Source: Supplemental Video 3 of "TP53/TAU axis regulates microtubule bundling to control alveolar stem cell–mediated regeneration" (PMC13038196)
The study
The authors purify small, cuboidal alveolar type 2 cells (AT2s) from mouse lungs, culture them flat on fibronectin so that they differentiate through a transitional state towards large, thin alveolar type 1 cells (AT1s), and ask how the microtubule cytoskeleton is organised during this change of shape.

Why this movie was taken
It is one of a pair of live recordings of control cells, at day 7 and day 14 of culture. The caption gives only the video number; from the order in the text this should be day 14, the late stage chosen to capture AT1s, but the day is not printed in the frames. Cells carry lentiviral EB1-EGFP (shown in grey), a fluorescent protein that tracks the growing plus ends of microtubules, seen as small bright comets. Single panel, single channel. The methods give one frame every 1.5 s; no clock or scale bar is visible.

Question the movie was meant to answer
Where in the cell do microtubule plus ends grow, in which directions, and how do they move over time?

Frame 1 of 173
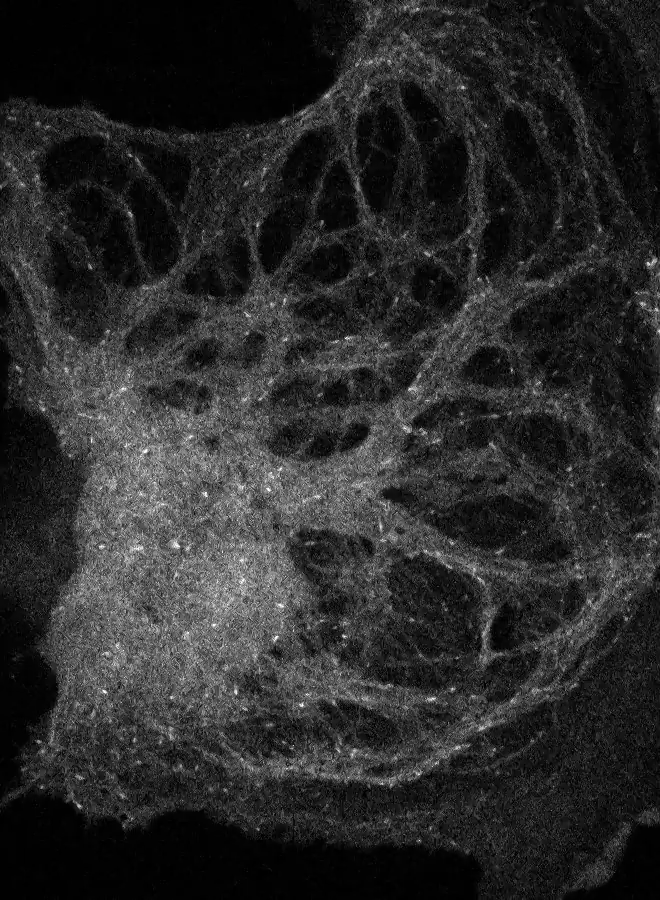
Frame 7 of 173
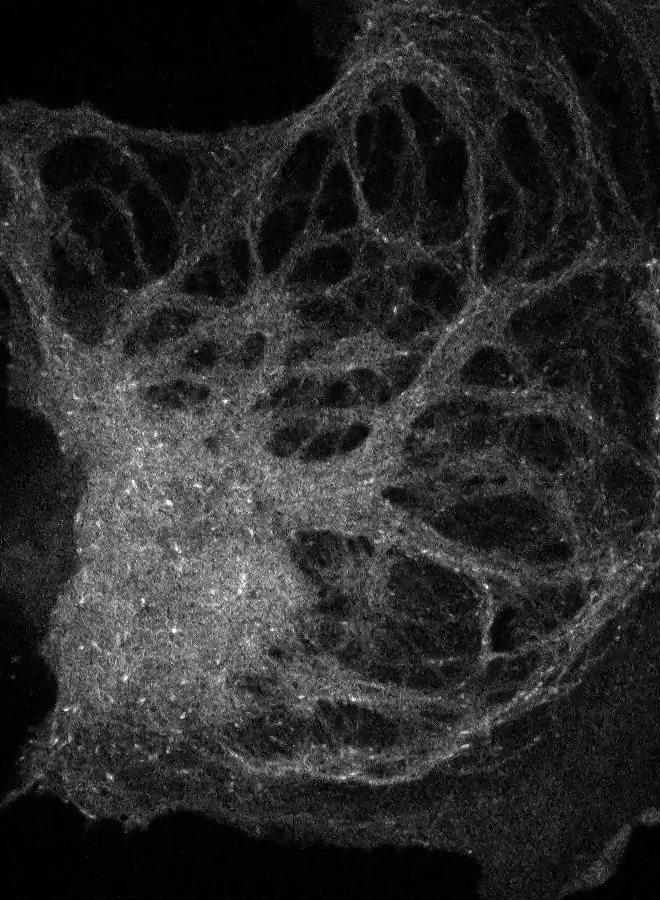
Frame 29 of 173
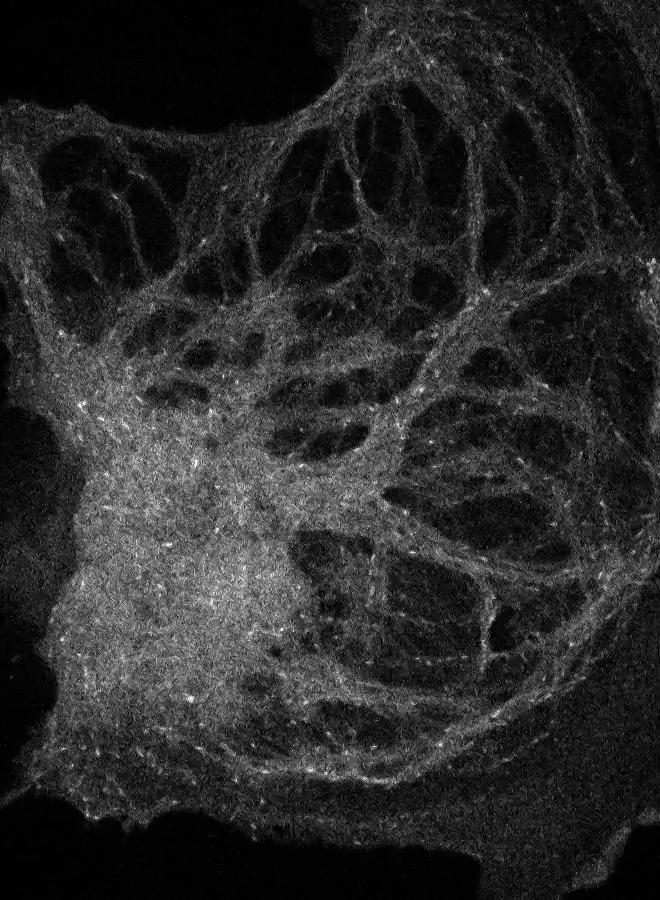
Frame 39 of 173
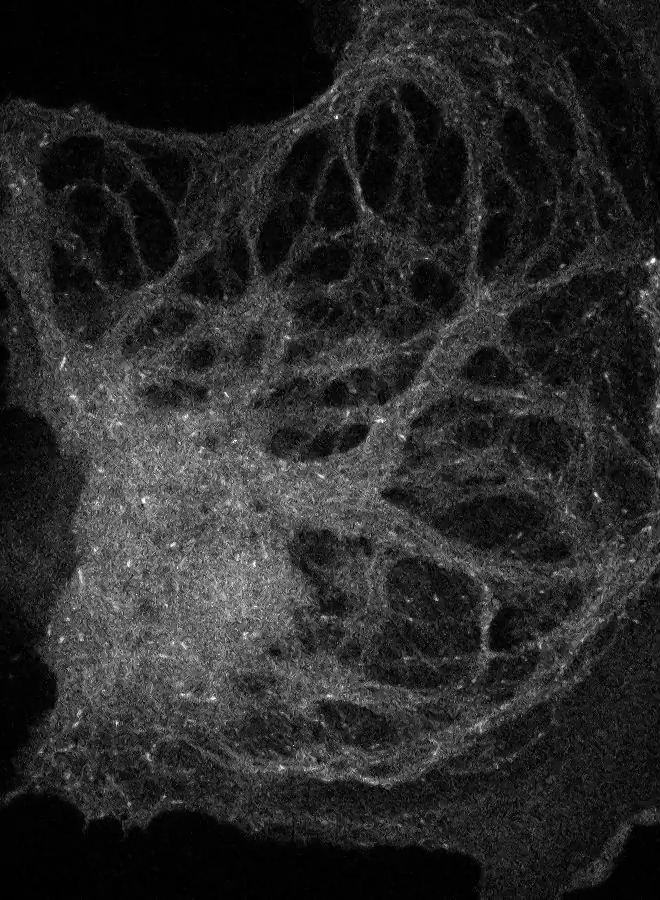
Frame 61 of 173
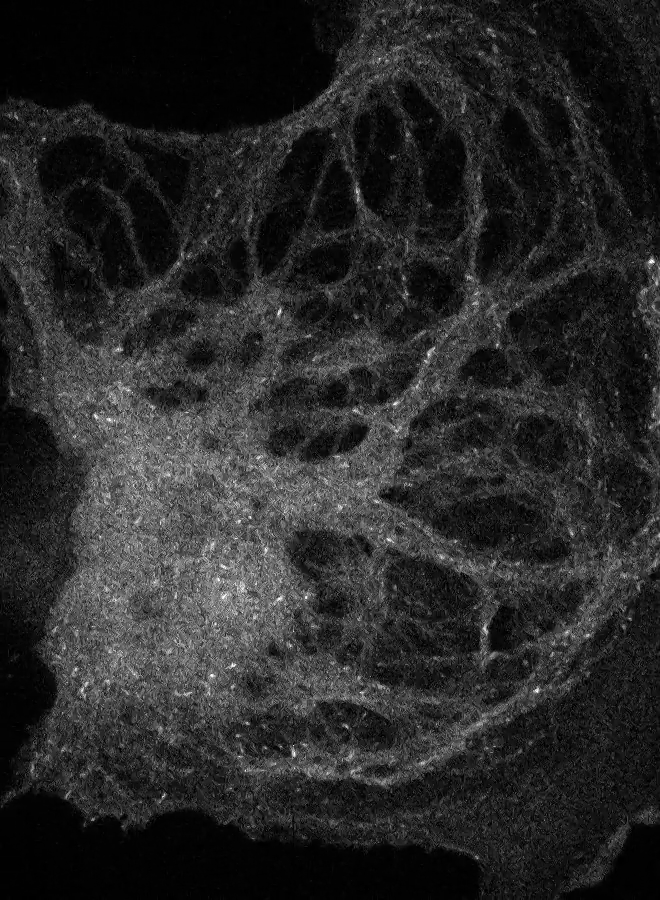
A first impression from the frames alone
Plus-end growth is biased outward in the body but runs both ways in the strands and rim of the same cell. Earlier tracking in the notes gives outward drift in the body (about 60% of bright runs), 72 runs toward the free edge against 25 away in the thin margin below it, and 90 against 103 along seven routes in the strands, neck and rim. The contact sheets agree that comets lie along strands and rim from first to last frame, not only at their bases. EB1 comets report growing plus ends (established), so these bundles contain microtubules of both orientations. Outward growth from one centre would not by itself give near-equal traffic in peripheral bundles. Local non-centrosomal nucleation or minus-end anchoring in the strands, growth that turns back at the rim, or loops around the ovals could (inference). A change of array polarity with spreading would fit a move towards AT1 form, but AT1 identity is not shown and this is one cell.

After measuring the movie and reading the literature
Two-way microtubule growth in bundles, already reported
In one flattened lung cell, microtubules near the body grow mostly outward while the outer bundles grow both ways, a two-way growth the authors already report; tracking adds that neighbouring growth tends to share a direction, although only 1 of 11 traced strands is clearly one-sided by itself.

The reader's counts hold in this one cell, but the main point is already published. The cause of the inward growth could not be tested: no nucleus, centrosome or minus-end marker is visible, and there is no second control day-14 cell.

Comets were tracked after removing the slowly changing background: 1,519 straight tracks, 7 after shuffling frames. Growth is moderately outward in the body (60 out, 29 in) and lower margin (53 to 16), and nearly balanced elsewhere (499 to 379). The decline with distance is weak (rho=-0.11, p=0.0009) and not smooth. The body against everything else does not reach significance (p=0.056); grouping it with its surroundings does, but those groups were chosen afterwards. Along eleven traced strands and rim bundles, growth is two-way: 106 out and 119 in after joining fragments. In 46 of 57 tiles laid without reference to strands, at least a fifth of comets run against the majority.

The paper says that day-7 cells grow from centre to cortex and day-14 cells both ways, and Figure 1K shows this cell with a two-way kymograph. The day-7 movie agrees: 330 out, 42 in. I did not find the body/strand split in the text or figures opened; the main supplement was unavailable.

What remains is a partial local bias. Nearby comets well separated in time share a direction in 66% of pairs, against about 50% expected; this survives leaving out the most one-sided strand (465 pairs) or every traced route (289 pairs). Early and late comets at one place agree 62% of the time. Against a strong patchwork, only 1 of 11 routes, the arch above the central oval (4 out, 26 in), survives correction; two more lean inward without surviving it, and no single tile does. One leaning strand loses its bias late, and for another the spectrum is near balance.

Inward comets begin all along the arch, as local nucleation would give, but rescue, refocusing and tracking gaps would look the same. Growth that bends round an oval and returns is also possible; direction round 43 ovals is only weakly uniform. Reversal within a track is rare (10 of 758).

Similar mixtures are known in fly dendrites and rat dendrites. The two-way growth is therefore sound and reported; the local bias is a small addition that needs more cells before it is said of AT1-like cells at large.

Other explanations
1. Growth leaves by one strand, bends at the rim or round an oval and returns along another (about 40% as a main source of inward traffic; compatible). For: growth points up beside the mid arch and back along it (map). Against: direction round 43 ovals is only weakly uniform (0.65, null 0.58-0.62), an excess that local agreement alone could give; few single tracks turn far. Comets lost and refound at bends would escape this test.
2. Non-centrosomal nucleation or minus-end anchoring in strands (about 40%; compatible). For: inward tracks start all along the mid arch (5, 6, 10, 6, 4 base to tip). Against: rescue, refocusing or tracking gaps (189 links) give the same.
3. Balance arises only from pooling one-way strands (about 10%). For: route differences. Against: 46 of 57 tiles mixed; lower rim 29/20, ESE strand 8/7.
4. Tracking error or drift (under 3%): shuffle, thresholds and spectrum agree.
5. Overlap with a neighbour or wrong centre (about 15% for part of the upper right): not excluded.

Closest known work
PMC13038196 (opened; source): same movie, bidirectional at day 14 and outward at day 7. What is left as new: the within-cell gradient (weak) and the partial local bias of bundles, in one cell.
PMC3570434 (opened): developing fly dendrites, 40-50% minus-end-out overall, some running mainly one way in either direction and many mixed. Nearest to the local bias; neurons, not epithelial bundles.
PMC5746200 (opened): rat dendrites hold mixed microtubules in locally polarised bundles; motor-PAINT on extracted neurons.
PMC12718633 (abstract only): mixed-polarity bundles in neuronal development.
PMC9579343 (opened): oligodendrocyte tau; no match for polarity.
Searches gave no other epithelial equivalent; they match titles and abstracts of open papers only.

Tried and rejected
First tracker: 296 false tracks after shuffling, replaced. Short margin path as one-way positive control: spectrum 0.82 out, but only 5/3 tracks, so it failed; the day-7 movie served instead. Kymograph spectrum poorly calibrated (synthetic 0.8 gave 0.56), used only for ranking. Circulation round ovals weak; few of 43 reach p<0.05 uncorrected. Whole-field radial score of Video 4 (0.49 out) rejected because neighbouring cells are included. My earlier claim that several strands have their own polarity is narrowed: 1 of 11 survives correction. Speed comparison dropped: no scale in the frames.

